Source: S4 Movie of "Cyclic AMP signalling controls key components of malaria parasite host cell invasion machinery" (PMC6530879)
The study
The authors study cyclic AMP signalling in asexual blood stages of the malaria parasite Plasmodium falciparum, grown in human red blood cells. They use parasite lines in which rapamycin switches on a split Cre recombinase that cuts out part of a chosen gene: adenylyl cyclase beta (ACβ), which makes cAMP, or PKAc, the catalytic subunit of the cAMP-dependent kinase.

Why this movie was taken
It shows the ACβ-HA:loxP line treated with rapamycin to remove ACβ; a companion movie shows the same line given vehicle (DMSO) only. Purified schizonts (mature parasites containing daughter merozoites) were mixed with uninfected red cells and filmed live after schizont rupture. Single panel, greyscale differential interference contrast, no fluorescent marker. Images were taken every 150 ms for at least 8 min; the file may not keep every image. The printed clock runs from 0:00:00 to 0:07:59, read as h:min:s. Scale bar 5 µm.

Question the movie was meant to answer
How do released merozoites lacking ACβ behave around red blood cells, and what, if anything, happens to the red cells they contact?

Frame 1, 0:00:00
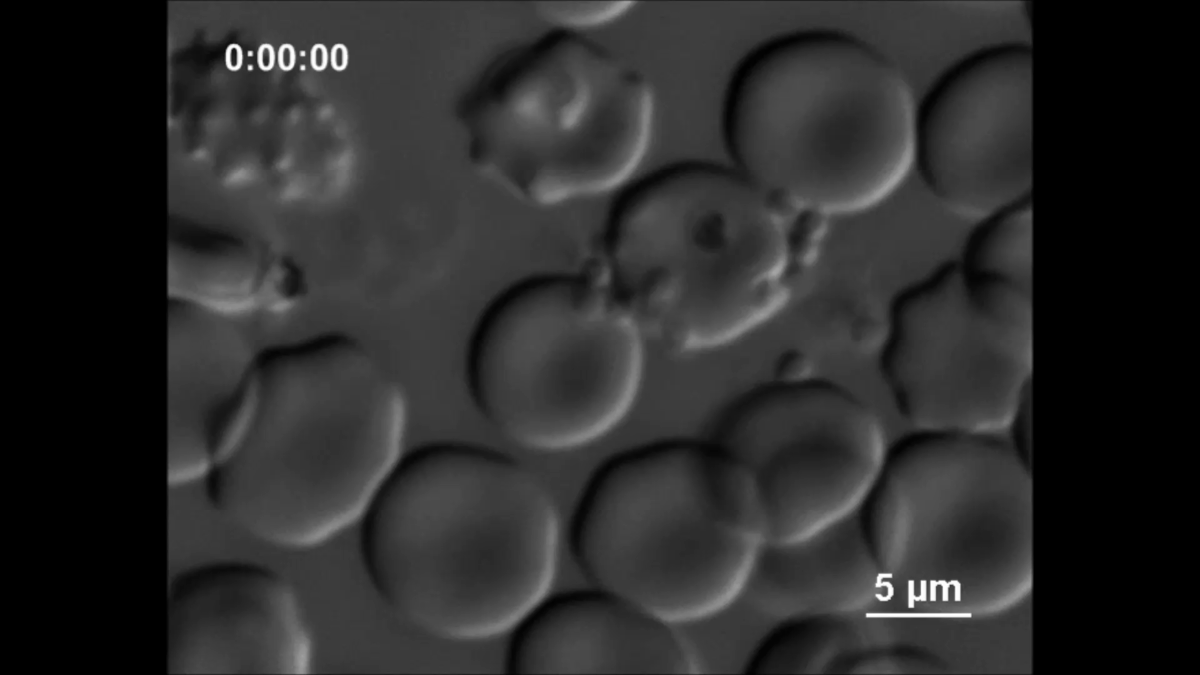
Plasmodium falciparum merozoites, each little more than a micrometre across, have been released among uninfected red cells and must enter one within minutes to survive. In normal invasion, known from other work, the merozoite attaches, uses surface ligands and its actomyosin motor to deform the red cell for about 10 s, turns its apical end to the membrane, secretes rhoptry proteins and builds a tight AMA1–RON junction. It then drives itself inside in about another 10 s. The red cell often crenates (echinocytosis) 20–60 s later and takes 5–10 min to recover (PMC4344246). ACβ makes the cAMP that releases PKAc from inhibition, and PKA phosphorylates targets including the AMA1 tail. Removing ACβ asks which of these steps needs that signal.

At the start, egress has already happened nearby: small merozoites cluster along the edges of a central red cell and where it touches its neighbours, and another sits on a red cell below. Attachment or close contact therefore seems possible without ACβ, though one still image cannot separate binding from settling. The knobbly body at the upper left is more likely a heavily crenated red cell than an unruptured schizont, because its margin bears pointed spikes and no dark haemozoin is visible in it. Most red cells are smooth, but a few are already scalloped or spiky, either from earlier parasite contact or from handling. No merozoite can be seen entering a cell.

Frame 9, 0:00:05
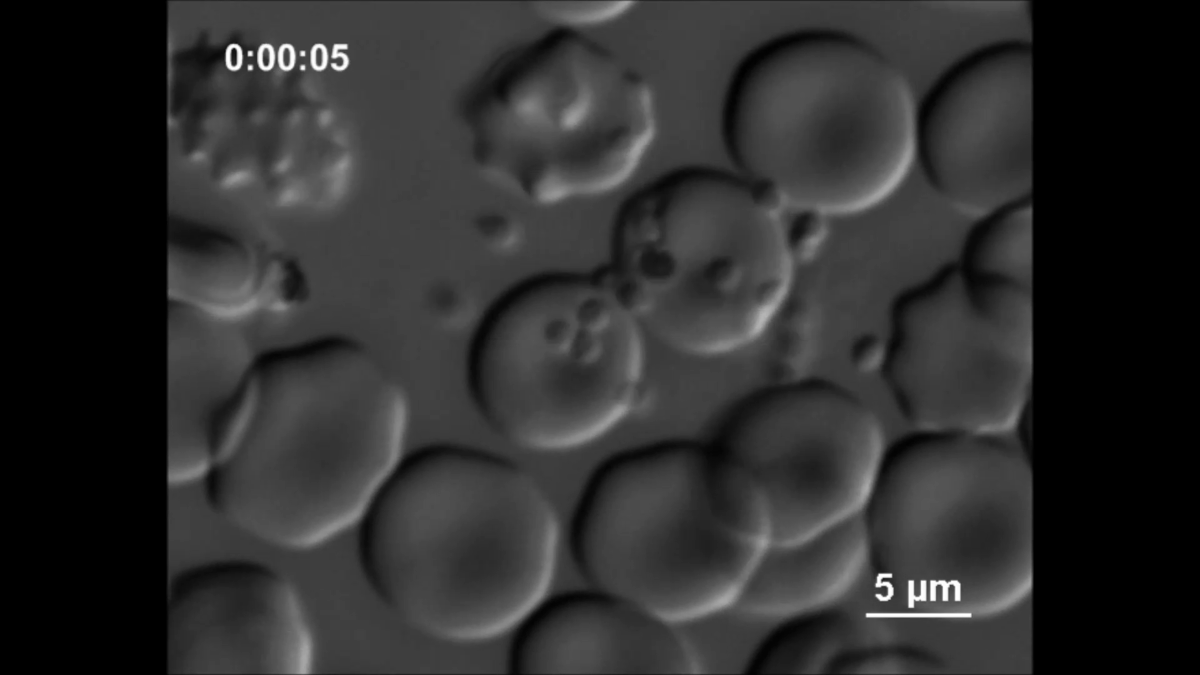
The merozoites are still scattering from a very recent egress, and in these 5 s they meet new red cells mostly by being carried rather than by invading. A compact dark body on the central red cell, probably the haemozoin-containing residual body, shifts toward the lower neighbour. It has no motor, so its movement points to flow or recoil after rupture. Over the same seconds, three merozoites come to lie on the face of that neighbour and others spread into the surrounding medium.

The central cell loses the ragged dents along its lower edge and rounds up as the cluster there thins. This could be recovery from a brief merozoite-driven deformation, or simply the removal of overlapping parasites. The merozoite earlier described as sitting on the red cell below is no longer distinct there, so that contact may have been loose. The three-merozoite cell stays smooth, with no visible entry. Normal invasion takes longer than this, so nothing yet separates these parasites from wild type.

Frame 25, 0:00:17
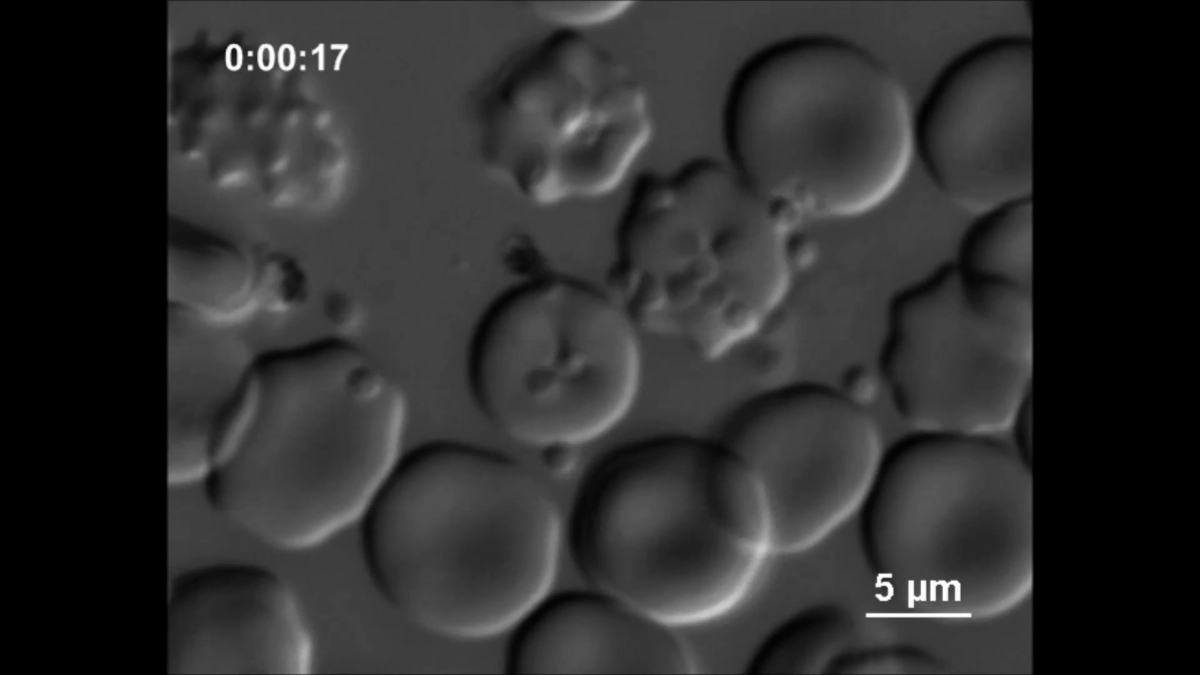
The red cells in contact with merozoites are now responding, so merozoites from the ACβ-deleted line can still act on the host surface. The strongest pull is on the already scalloped cell just above the central one. A merozoite reaches its margin by about 7 s, and from about 10 s deep folds converge on the parasite as it moves toward the middle of the face; they still hold at 17 s. The central cell, smooth at 5 s, is creased by merozoites at its rim by about 8 s, becomes mottled by about 11 s, scalloped by 14 s and clearly spiky by 17 s, while merozoites remain on or against it. On its lower neighbour, one of the three merozoites shifts back toward the junction with the central cell; the other two stay paired, and by 17 s creases radiate from them across the membrane.

The responses probably differ. Creases converging on a parasite suggest adhesion coupled to its motor, since in other work cytochalasin D weakens deformation. Whole-cell spikes suggest echinocytosis, which other work finds is lost when RH5–basigin binding is blocked but not when the AMA1–RON2 junction is blocked (PMC4344246). Strong wrapping could also produce part of the central cell's shape.

Another merozoite reaches the scalloped cell at the left, while untouched red cells stay smooth. No merozoite is clearly seen entering, but it is too early to call that failure.

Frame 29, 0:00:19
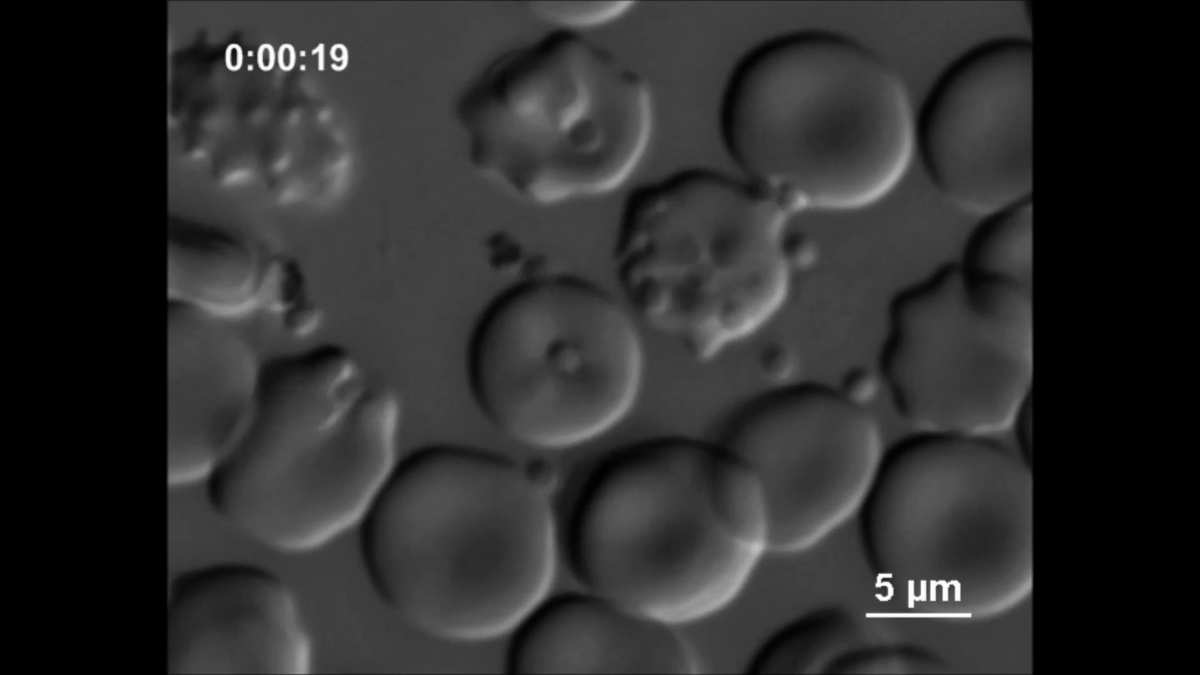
Merozoites from the ACβ-deleted line are pulling strongly but reversibly on red cells, so this early step probably does not need ACβ-made cAMP. On the left-hand scalloped cell, a merozoite that rested on a nearly flat surface at 17 s raises creases around itself within about a second. By 19 s the host edge has folded into a deep notch around it, probably through surface adhesins coupled to the actomyosin motor.

Two other hosts do the opposite at the same time. On the scalloped cell above the central one, the deep folds loosen from about 18 s and by 19 s the cell has sprung back to the outline it had before contact, with the round merozoite exposed on its face. The creased neighbour of the central cell also relaxes and leaves one distinct merozoite on a smooth face; its partner is no longer distinct, probably out of focus. This fast elastic rebound suggests the pull has stopped. In normal invasion, a pause often follows deformation before entry, but 2 s is too short for entry, and either parasite could equally be losing its grip.

The central cell stays spiky, supporting echinocytosis there as a separate, longer-lasting response.

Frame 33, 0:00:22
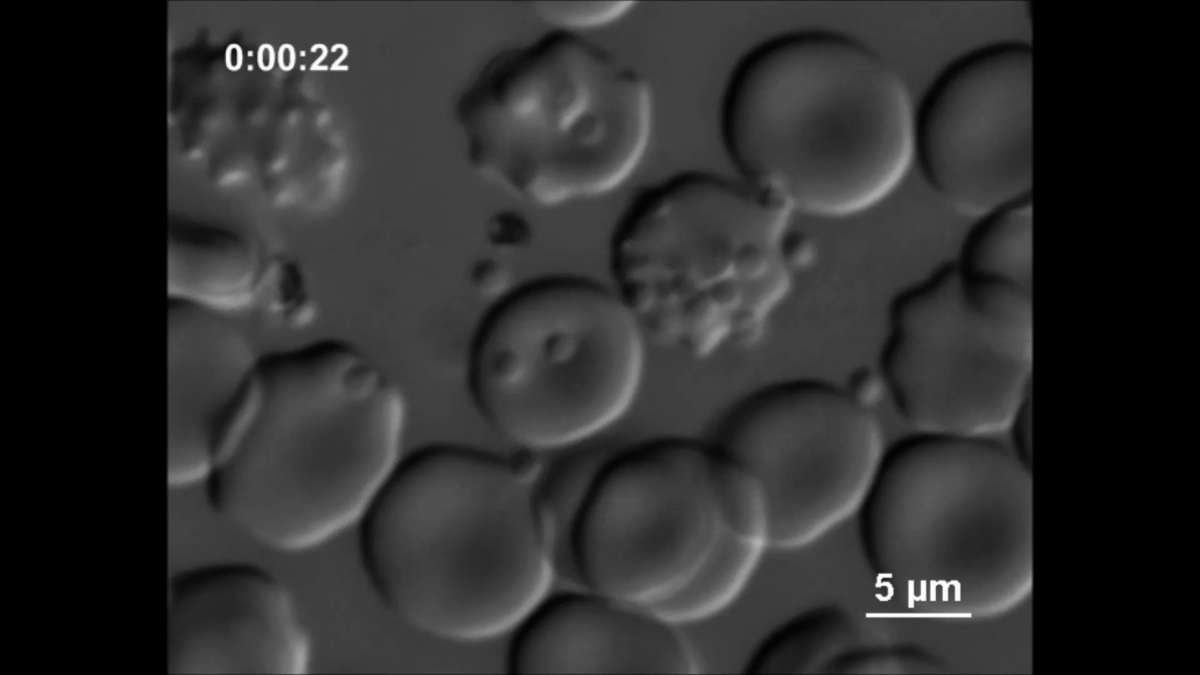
The left-hand red cell's membrane springs back from its deep fold in under 2 s, while the merozoite stays at its margin. The pull there has therefore eased without an obvious loss of contact. This is the third deformation to end this way, which supports short bursts of parasite pulling on an elastic host. The pause could precede entry, but no merozoite is seen sinking in, and a junction cannot be judged from contact alone.

The central cell does not rebound: its long lower projection shortens and finer, more numerous bumps cover its surface, strengthening the case for echinocytosis over simple wrapping. Rhoptry lipids inserting into the outer membrane leaflet, suggested in other work (PMC4344246), or ion and water movement could drive this, though the movie measures neither. A merozoite that was free in the medium reaches its lower edge by 21 s, after the spiking began, so it cannot have started it.

The smooth neighbour shows a second round body that sharpens into focus, probably the partner that lay beside the first until about 17 s. Both now rest on its face without renewed creasing, and so does the merozoite on the scalloped cell above the central one. Contact therefore outlasts pulling on at least three hosts.

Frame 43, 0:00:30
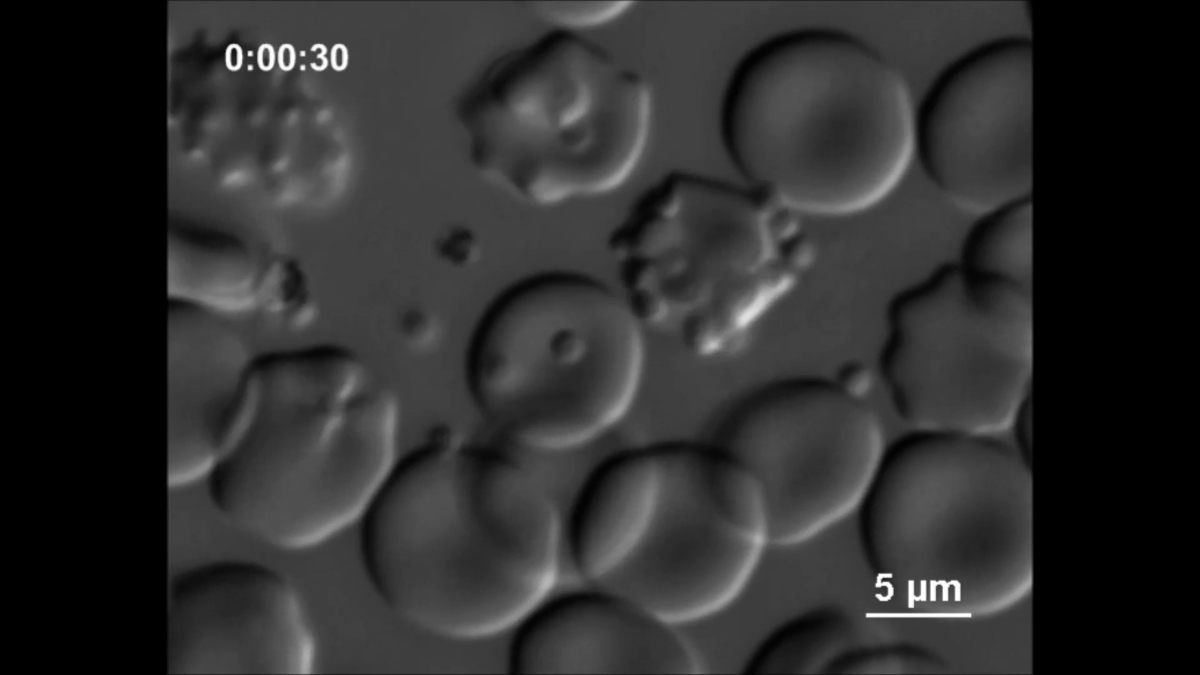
The merozoite on the left-hand red cell pulls again, so its earlier pause was an interval between bouts rather than the start of entry. The host surface was nearly smooth at 22 s; creases appear beside the parasite by 24 s, deepen by 26 s and still run inward across the face at 30 s. Adhesion and probably the motor can therefore re-engage without ACβ, while the step that would commit the parasite to entry has not been seen.

On the smooth neighbour, one merozoite keeps its place on the face for 8 s without denting it or visibly sinking in. The second blurs near the margin, which reads more like a change of focus than entry. Attachment there seems stable but quiet.

The central cell's many fine bumps give way to fewer, coarser projections and an angular outline, so its echinocytosis is still remodelling. Some of the rounded bodies at its rim are probably merozoites. A free merozoite and the dark residual body drift apart in the medium, probably carried by flow.

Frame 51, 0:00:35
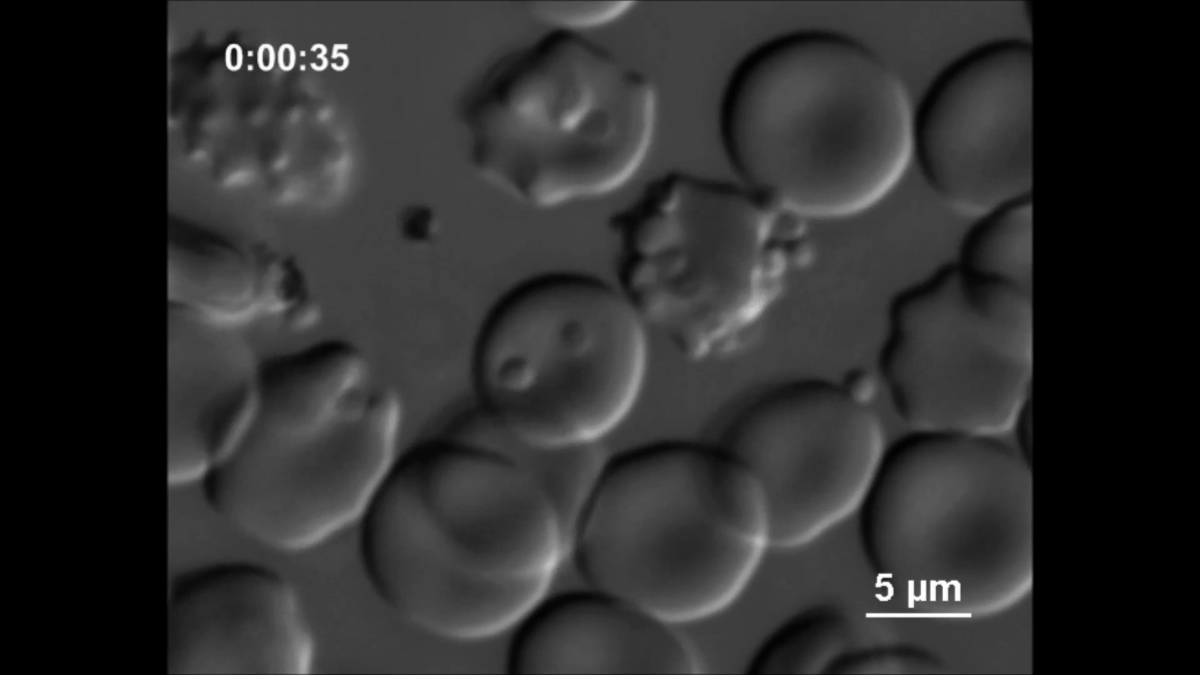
The merozoite on the left-hand red cell sustains and strengthens its second pull, now more than 10 s long. By 32 s the thin creases have merged into a notch at the host's edge, and a round body, probably the merozoite, remains cradled there at 35 s with a raised lip of membrane beside it. Adhesin binding coupled to the motor would explain this wrapping. The parasite is still at the notch and not clearly inside, so this could be deep indentation or a prelude to entry.

On the smooth neighbour, the second merozoite returns to sharp focus as the first softens, confirming that its earlier blur was not entry. Both shift while keeping nearly the same spacing, as if the red cell had tilted and carried them. That favours real attachment, still without deformation.

The central cell stays echinocytic, with beads along its right rim that may be merozoites or membrane projections. The free merozoite fades out of focus, probably drifting away.

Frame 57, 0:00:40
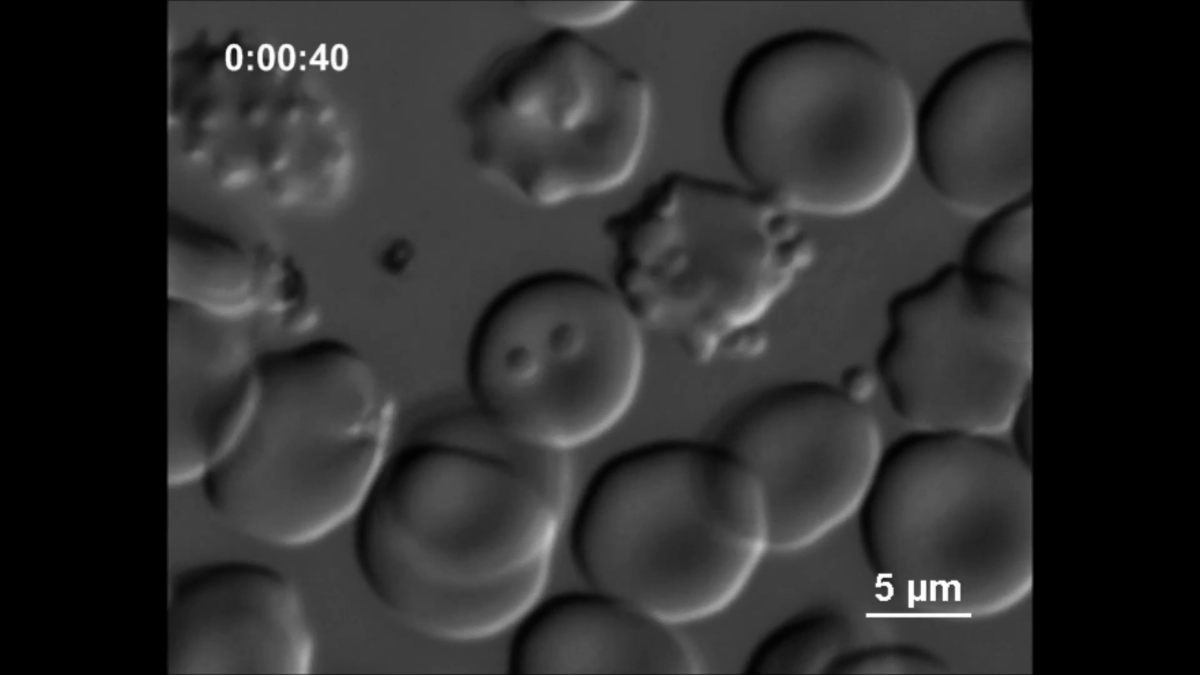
The merozoite on the left-hand red cell ends its long second pull without entering, then the membrane buckles again almost at once. By 37 s the notch has sprung open and a round body, probably the merozoite, lies on the smoothed face just inside the margin. Small creases return beside it by 38 s and sharpen by 40 s with a raised lip at the edge. The deep wrapping at 35 s was therefore reversible indentation. Repeated grip and release, probably by adhesins and motor, evidently persists without ACβ, with no sign yet of a junction committing the parasite to entry.

On the scalloped cell above the central one, the merozoite that pulled until 18 s and has rested on the face since then turns flat and dark at 37 s and is no longer distinct by 40 s. No creasing or sinking-in is seen and the host keeps its earlier outline, so detachment or defocus is likelier than entry, which this view cannot strictly exclude.

On the smooth neighbour, the two merozoites come closer together, mostly after 38 s, from about 3 to 2.5 µm. This weakens my idea that they were simply carried as a fixed pair; one may be moving over the surface, although host tilt could foreshorten the gap. Neither dents the membrane.

The central cell remains echinocytic, and the beads along its right and lower edges resolve into rounded, micrometre-sized bodies, making attached merozoites more likely there.

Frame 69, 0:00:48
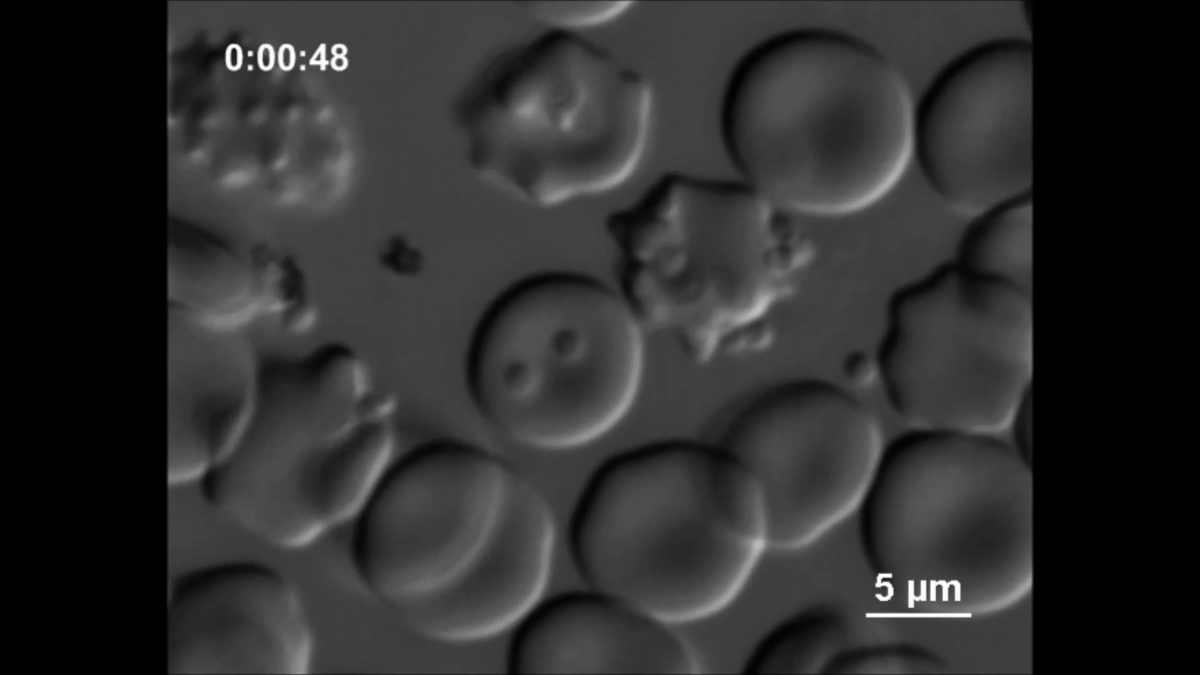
The merozoite on the left-hand red cell makes its strongest pull so far, and the host's response is no longer confined to the contact site. The small creases at 40 s become a notch by 42 s. A broad hollow forms beside it by 44 s, and between 47 and 48 s the upper and lower margins become lobed too. Small rounded bodies remain exposed at the mouth of the notch; at least one is probably the merozoite, so it has not entered. Adhesin–motor pulling could buckle the whole membrane, but the distant lobes could instead mark early echinocytosis like the central cell's. Rebound would favour the first, and persistent spiking the second.

On the smooth neighbour, the two merozoites separate again to nearly 3 µm without denting the surface. Their earlier approach was therefore not sustained, which weakens the idea of directed movement and fits small shifts while attached, or host tilt.

The central cell stays spiky with rounded bodies at its rim, showing neither recovery nor recognisable entry.

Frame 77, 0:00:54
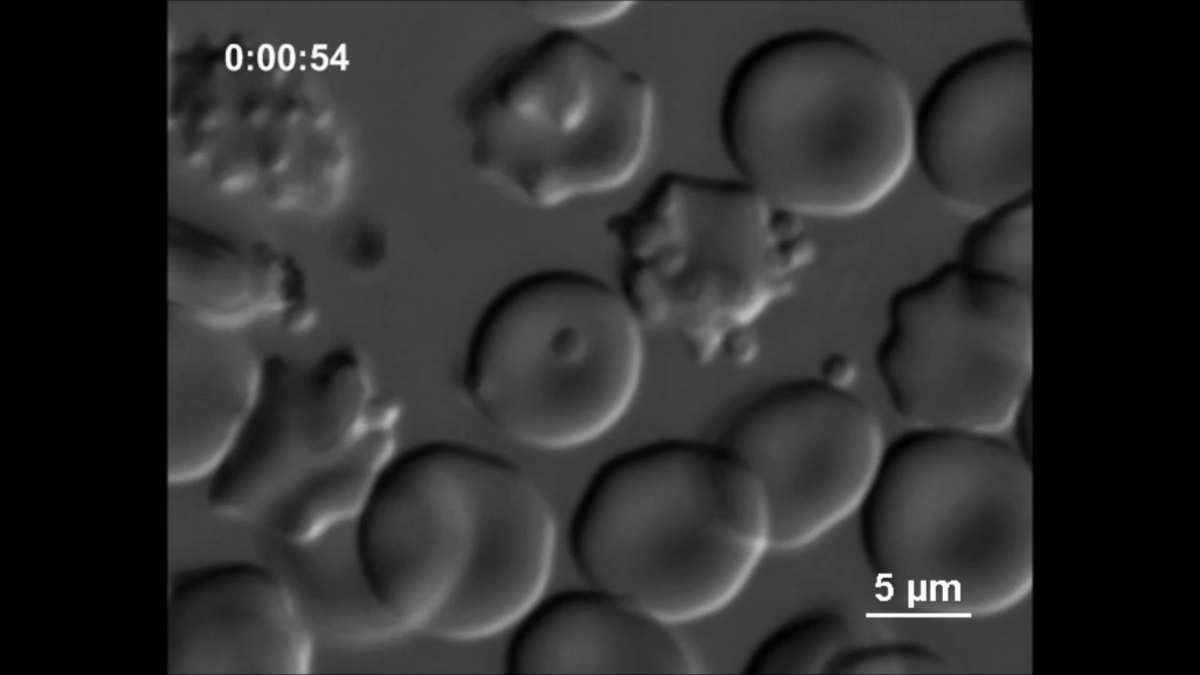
The left-hand red cell does not rebound; it collapses further, so the merozoite's third pull is either still acting or has given way to a lasting host response. By 51 s a long fold runs inward from the notch, and by 54 s the cell is a few-armed star with concave sides. These broad folds converging on the contact site fit sustained adhesin–motor pulling better than the fine spikes of echinocytosis, although early echinocytosis remains possible. Small rounded bodies still protrude at the notch, with no recognisable entry.

On the smooth neighbour, one of the two merozoites leaves the face by 51 s, and a small kink with a faint projection appears at the nearby margin by 54 s. It has probably shifted to the edge and begun to indent it, or slipped off; 3 s is too brief for normal entry. The other stays quiet.

A free merozoite near the right-hand scalloped cell reaches the margin of a smooth cell, probably by drifting, without yet deforming it. The central cell remains echinocytic.

